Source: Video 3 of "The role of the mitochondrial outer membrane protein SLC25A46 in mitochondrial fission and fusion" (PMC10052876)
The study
The authors knock out SLC25A46, a mitochondrial outer membrane protein mutated in neurodegenerative disease, in immortalised human fibroblasts, put back the normal protein or patient variants, and examine mitochondrial shape, protein complexes and lipids. They also film where the protein sits in living cells.

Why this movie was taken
It is part of the live imaging of the protein's position on moving mitochondria. Fibroblasts stably overexpress SLC25A46 tagged with GFP (green, shows where the protein is). Mitochondria are stained with MitoTracker Deep Red (shown in white). This is a single-panel, magnified crop from a larger spinning-disk confocal recording, in which each channel was captured every 0.5 s for 1 min. The crop has 40 frames; which part of the minute it covers is not stated. No clock or scale bar is visible in the frames supplied. No drug or other treatment is mentioned.

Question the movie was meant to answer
Where is SLC25A46-GFP on the mitochondria over time, and how does its position relate to any change in their shape or connections?

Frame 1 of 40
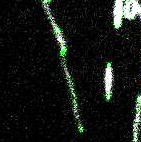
These fibroblast mitochondria are double-membraned tubules whose lengths reflect a balance of fusion and fission. In other work, mitofusins join the outer membranes and OPA1 the inner ones, while DRP1, recruited from the cytosol and often at ER contacts, constricts and cuts the tubule. SLC25A46 sits in the outer membrane and has been linked to mitofusins, OPA1, the cristae-organising MICOS complex and lipid transfer, so it could act on either side of that balance. The movie asks whether it marks the places where tubules change shape, divide or join.

At the start, SLC25A46-GFP is concentrated in patches rather than spread evenly. It caps both ends of the short, isolated mitochondrion, marks the free tip of the long thin tubule, and forms two strong foci partway along that tubule, on either side of a MitoTracker-rich stretch. Very strong MitoTracker signal could hide weaker GFP in the thicker organelles. Below the lower focus the tubule's MitoTracker signal is weak, probably because it is narrow there and holds little matrix, though lower membrane potential or focus could contribute. That focus may mark a future division site, a past junction or simply a stable domain; one frame cannot tell, and overexpression may exaggerate the clustering.

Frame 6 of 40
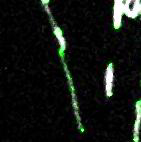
SLC25A46-GFP stays concentrated at the same places as the mitochondria jostle, and no division or fusion occurs over this interval, about 2.5 s. The two foci on the long tubule, its tip spot and the tip cap on the neighbouring tubule at the edge all persist, so these are probably lasting outer-membrane domains rather than chance clusters of freely diffusing protein. What anchors them is unknown: binding partners, membrane curvature or contact with another organelle are all possible.

The lower focus is not rigid. In frames 5 and 6 it reaches farther down into the thin tubule, becoming roughly a third longer, as if SLC25A46-rich membrane were spreading or being drawn into the narrow part. MitoTracker signal is weakest just below the focus but does not vanish, so that stretch is probably a narrow connection holding little matrix, not a gap. The thick segment above looks fuller in the latest frame, perhaps as matrix gathers there, but a brief change in focus could look the same. Weaker GFP spots along the thin stretch vary between frames. The short mitochondrion tilts slightly without sustained shortening.

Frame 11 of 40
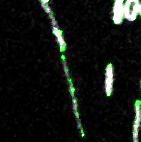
The long mitochondrion appears to divide within its lower SLC25A46-GFP focus, so the possibility that this focus marked a future division site gains support. A break first shows just under the focus in frame 7, but MitoTracker signal was already about as weak there in frame 3, and the break closes again in frame 8. In frame 9 the focus itself splits, and the cleft between its two parts persists through frame 11.

The larger part, about 70% of the GFP, stays with the thick upper segment, and the smaller part caps the thin lower one. Together they carry about as much GFP as the focus did before, so an existing membrane domain was probably split, rather than new protein arriving at the ends. DRP1 probably makes the cut, but it is not labelled here. MitoTracker signal in the cleft is dim but not gone at frame 11 and the new ends remain close and aligned, so a thin bridge may still join them. The lower segment's far tip moves slightly away, suggesting gentle pulling or stretching. SLC25A46's position fits a role in fission but does not prove one.

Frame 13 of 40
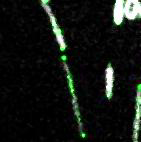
The two products of the apparent division stay separate, each with SLC25A46-GFP at its new end, which strengthens the case for fission. MitoTracker signal in the cleft now falls close to background, so any matrix connection is being lost. Meanwhile the upper end's GFP weakens as the lower cap becomes rounder and brighter, until each holds about half. Protein or membrane may still be passing to the lower tip through a last thin bridge, though a change in focus could also shift the balance. The caps barely move apart and the lower segment's far tip stays put, so no net pulling apart is visible yet.

The neighbouring tubule at the edge advances toward the top of the field, with most of the movement in the second frame step. Its SLC25A46 cap leads, and a narrow, MitoTracker-poor neck appears behind it, as if the tip were being drawn out. In other cells, KIF5B motors pull out thin mitochondrial tubules this way, mostly at ER contacts (PMC7478960); neither is labelled here. SLC25A46 therefore marks an extending tip as well as a division site, so its presence alone does not predict fission.

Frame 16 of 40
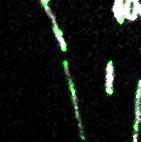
The two products of the apparent division are now moving apart, which makes complete fission more likely and a hidden bridge or imminent re-fusion less so. The gap roughly doubles over about 1.5 s, mostly because the lower segment retreats while the upper end stays nearly in place. The lower segment's new end and its mid-length SLC25A46-GFP patch move farther than its far tip, so the piece both shifts away and shortens slightly, probably through elastic recoil plus motor pulling or cytoplasmic flow; neither motors nor cytoskeleton are labelled. SLC25A46 stays at both new ends, so these domains outlast the cut. The far-tip spot is dimmer in the last frame, perhaps from a focus change.

The neighbouring tubule's tip advances further, then slips back. The full recording this crop comes from shows a branched mitochondrion just beyond the edge, and the capped tip now runs onto its trunk and overlaps it. Contact or a brief fusion attempt is possible, but overlap in projection looks the same. The short mitochondrion drifts upward with SLC25A46 at both ends and does not divide.

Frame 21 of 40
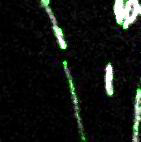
The division products stay apart, with no sign of re-fusion over this interval, about 2.5 s. The gap widens only a little more, this time because the upper segment's cut end draws back early on while the lower end nearly holds still. The thick stretch beyond the upper SLC25A46-GFP focus therefore shortens slightly, probably as membrane rounds up at the tip. Separation has slowed for now. SLC25A46 still caps the lower cut end, though as a smaller spot, and the far-tip spot reappears, so its earlier dimming was not loss of protein.

The neighbouring tubule at the edge now retracts steadily, giving up much of its recent advance, with SLC25A46 still at its tip. The tip still overlaps or touches the branched mitochondrion beyond the edge as it slides back, so any contact is not holding it firmly. The protein thus marks a mitochondrial end whether it extends or retracts, favouring a stable tip domain over one tied to forward pulling.

The dense cluster is a rod-shaped mitochondrion, with its own SLC25A46-capped end, lying against a looped tubule. A GFP-marked corner of the loop now pushes out beside the rod's tip, so two organelles are shifting, without evident fission or fusion.

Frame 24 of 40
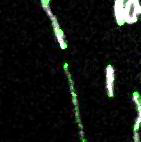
The neighbouring tubule at the edge swings its SLC25A46-GFP tip clear of the branched mitochondrion beside it. In the first step the tip moves sideways by about its own width, then nearly holds its height, while the shaft behind it bows the other way and is sharply bent by frame 24. The full recording shows the bowed part lying over, or against, one limb of the branched mitochondrion. The two could be sticking there while the tip is pulled away, or simply crossing; microtubule motors or a tether are plausible, but neither is labelled. Since the tip comes free with its cap intact, any earlier contact did not become a lasting fusion. The domain survives bending as well as extension and retraction.

The division products move somewhat farther apart, as the lower cut end slips back in the first step and then holds. Their separation was therefore not finished. On the upper segment, SLC25A46 shows as a distinct spot at the cut end, separate from the focus farther back. Its strength there has changed little, so weaker MitoTracker overlap probably reveals protein that was already present.

The loop's GFP-marked corner withdraws and fades, consistent with shifting organelles rather than fission.

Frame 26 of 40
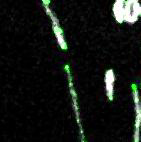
The neighbouring tubule's SLC25A46-GFP tip advances again, slightly in the first step and farther in the second, while the bowed shaft partly straightens. Straightening can supply at most about a third of this advance, so the tip is probably also being pulled and the tubule stretched or slid forward. The tip's appearance supports stretching: by frame 26 the cap is a compact, MitoTracker-poor bead on a narrow neck, much as it was during the earlier advance. A motor, or release from a tether, could drive this; neither is labelled. SLC25A46 there may sit on membrane enclosing little matrix.

The short mitochondrion drifts back down and becomes club-shaped, its upper part thicker and its lower end tapered with a clear SLC25A46 cap. MitoTracker signal thins at that end, so matrix may have shifted upward and uncovered the cap. The upper cap's GFP has faded, though, which suggests that tilt out of focus also contributes. It does not divide.

The division products stay apart, each new end still carrying SLC25A46, and the lower one slips back only slightly.

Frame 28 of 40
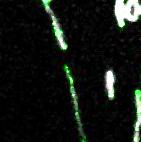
The neighbouring tubule reverses again. Its SLC25A46-GFP tip slips back mostly in the first step and swings sideways toward the branched mitochondrion beside it, while the shaft stays fairly straight. The compact, MitoTracker-poor bead and its narrow neck give way to a broader end joined to matrix-rich tubule, so the neck was probably a reversible product of stretching, with matrix refilling the tip as it relaxed; refocusing could contribute. It narrowed without dividing, so an SLC25A46 cap beside a constriction does not by itself predict a cut.

The division products stay apart, with the lower cut end holding its position. SLC25A46 there changes from a compact cap into a streak along a tapering end. The protein may be spreading along the membrane, or matrix may have withdrawn and unmasked protein already present.

In the cluster, the end of the rod-shaped mitochondrion pushes out with SLC25A46 at its tip; this is a different organelle from the loop that showed a GFP-marked corner earlier. The short mitochondrion's lower cap is clear at frame 27, then draws in as MitoTracker signal reaches farther toward that end, shortening the organelle by about a tenth. Matrix shift or tilt explains this better than loss of protein.

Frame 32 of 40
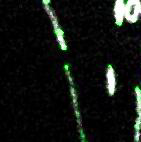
The short mitochondrion reverses its lopsided shape and moves back toward the top of the field without dividing. Its upper end advances first, then its lower end follows, so it briefly lengthens before catching up. The club shape becomes fuller toward the lower end, then spindle-shaped, and SLC25A46-GFP stands out again at the upper tip. In the less saturated full recording, GFP at that tip had faded to about a third of its earlier level and more than doubles at frame 32, while the lower end's GFP changes little. MitoTracker masking alone therefore cannot explain the change. The upper tip probably tilted out of focus and came back, or protein moved along the membrane.

The division products stay apart with the gap nearly unchanged. On the lower piece, the SLC25A46 streak resolves back into a compact cap at the cut end, with MitoTracker signal visible behind it. This favours a reversible change in spreading or masking over dispersal of the domain after fission.

The neighbouring tubule advances slightly, mainly in the first step, then bows again toward the branched mitochondrion with a narrower, still-capped tip. Its cap persists through another bending cycle without division or lasting fusion.

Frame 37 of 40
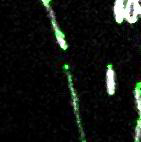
The short mitochondrion pushes out and withdraws an SLC25A46-GFP tip that holds little matrix, without dividing or fusing. The upper tip pulls in by frame 36, hiding its cap, then re-emerges in a single step at frame 37 as a distinct MitoTracker-poor bead, lengthening that end by roughly a tenth of the organelle. The edge of the matrix-rich body stays nearly still during that step, so outer membrane may be drawn out ahead of the matrix, or a narrow tip may have come back into focus.

The neighbouring tubule straightens, then bows again with its tip nearly still. Its tip advances mostly in the last step, while the shaft stays bowed. Straightening cannot explain this advance, so pulling on the broad, SLC25A46-rich cap is more plausible; no motor or tether is labelled.

The division products remain separated by a stable gap, both ends still capped. The lower cap is joined to its tubule by a very faint neck, but a similar one at frame 34 filled in again, so this probably reflects little matrix rather than a second cut.

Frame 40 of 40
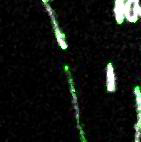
The products of the apparent division end the movie still separate, about 15.5 s after the SLC25A46-GFP focus split, making lasting fission the best reading. SLC25A46 stays at the lower cut end, and its faint neck fills at frame 38, weakens again at 39 and partly returns at 40. This supports shifting matrix or focus over a second cut.

In the short mitochondrion, the upper SLC25A46 bead dims at frame 38 but is not yet filled. MitoTracker signal reaches farther into it at frame 39 and fills the tip at frame 40, as the lower end draws up and the whole organelle shifts the same way. Matrix probably moves into the tip along with the organelle, though tilt could contribute. It does not divide.

The neighbouring tubule's capped tip gives up its advance mostly in the first step, then edges sideways and narrows.

SLC25A46 thus marks the one apparent division site, but also ends that persist through movement without dividing. No lasting fusion was seen, so its role there, and any causal role in fission, remain untested here.

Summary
Fibroblast mitochondria are tubules whose length depends on the balance of fusion and fission. SLC25A46-GFP, in their outer membrane, is concentrated at ends and at foci along the tubules. These 40 frames are the first 40 of the full recording, in order and without gaps. Times assume 0.5 s per frame; the supplied full recording has 91 frames rather than the 120 expected for 1 min, so each step could be up to about 0.66 s.

At 0 s the long tubule carries two strong foci, the lower one where a thick, matrix-rich stretch meets a thin one. A break flickers below it at 3 s (frame 7), and at 4 s (frame 9) the focus splits in two, leaving SLC25A46 on both sides. MitoTracker signal between the parts fades close to background by about 6 s (frame 13). The pieces then separate, mainly as the lower one retreats, until about 12.5 s (frame 26), and stay apart to 19.5 s. They are still apart at the end of the full recording, so this is most likely fission. DRP1 probably made the cut, but it is not labelled.

The neighbouring tubule's capped tip repeatedly advances, retracts and bends from about 6 s onward, overlapping a branched mitochondrion just outside the crop. The short mitochondrion moves, shortens by about a tenth and does not divide. No lasting fusion was seen.

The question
The movie answers this partly. It shows clearly where SLC25A46-GFP is: at mitochondrial ends and in lasting foci (frames 1, 13, 24 and 40). One focus lies at the apparent division site beforehand (frames 1–8), and its two parts cap the new ends afterwards (frames 9–40). GFP in the two parts at first roughly equals that in the original focus, so the cut probably ran through an existing domain. That fits a role in fission.

It does not show cause. There is one event and the protein is overexpressed. The upper focus and the tips of the undivided mitochondria also carry SLC25A46, and a capped neck narrowed without cutting (frame 26), so its presence does not predict division. Fusion is untested in this crop.

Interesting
First, SLC25A46-rich tips can hold little MitoTracker signal. The short mitochondrion's tip pulls in, then re-emerges while the edge of its matrix barely moves (frames 36–37), and fills only later (frames 39–40). Outer membrane may be drawn out ahead of the matrix. Confidence is low, because focus or tilt could mimic this. Volumetric super-resolution imaging with separate outer-membrane, inner-membrane and matrix markers would test it.

Second, the two caps stay close for about 2 s after the focus splits, while MitoTracker between them fades and the balance of GFP shifts toward the lower one (frames 9–13). A remaining membrane bridge or an outside tether, such as the ER, could hold them. The delay is fairly clear, but its cause is speculative. Photobleaching matrix GFP on one side would test continuity during the delay; ER and DRP1 labels would test the tether and timing.

Third, the neighbouring tubule's capped tip overlaps a branched mitochondrion, swings free, and its shaft bows where it meets one limb (frames 14–26). It may be sticking there, briefly trying to fuse, or only crossing. In other cells, fusion is often followed by fission of the same mitochondrion (PMC3359327). Confidence is good for overlap and bending and low for contact. Photoactivated matrix GFP in one partner would test for mixing, and microtubule and ER imaging would test what moves the tip.

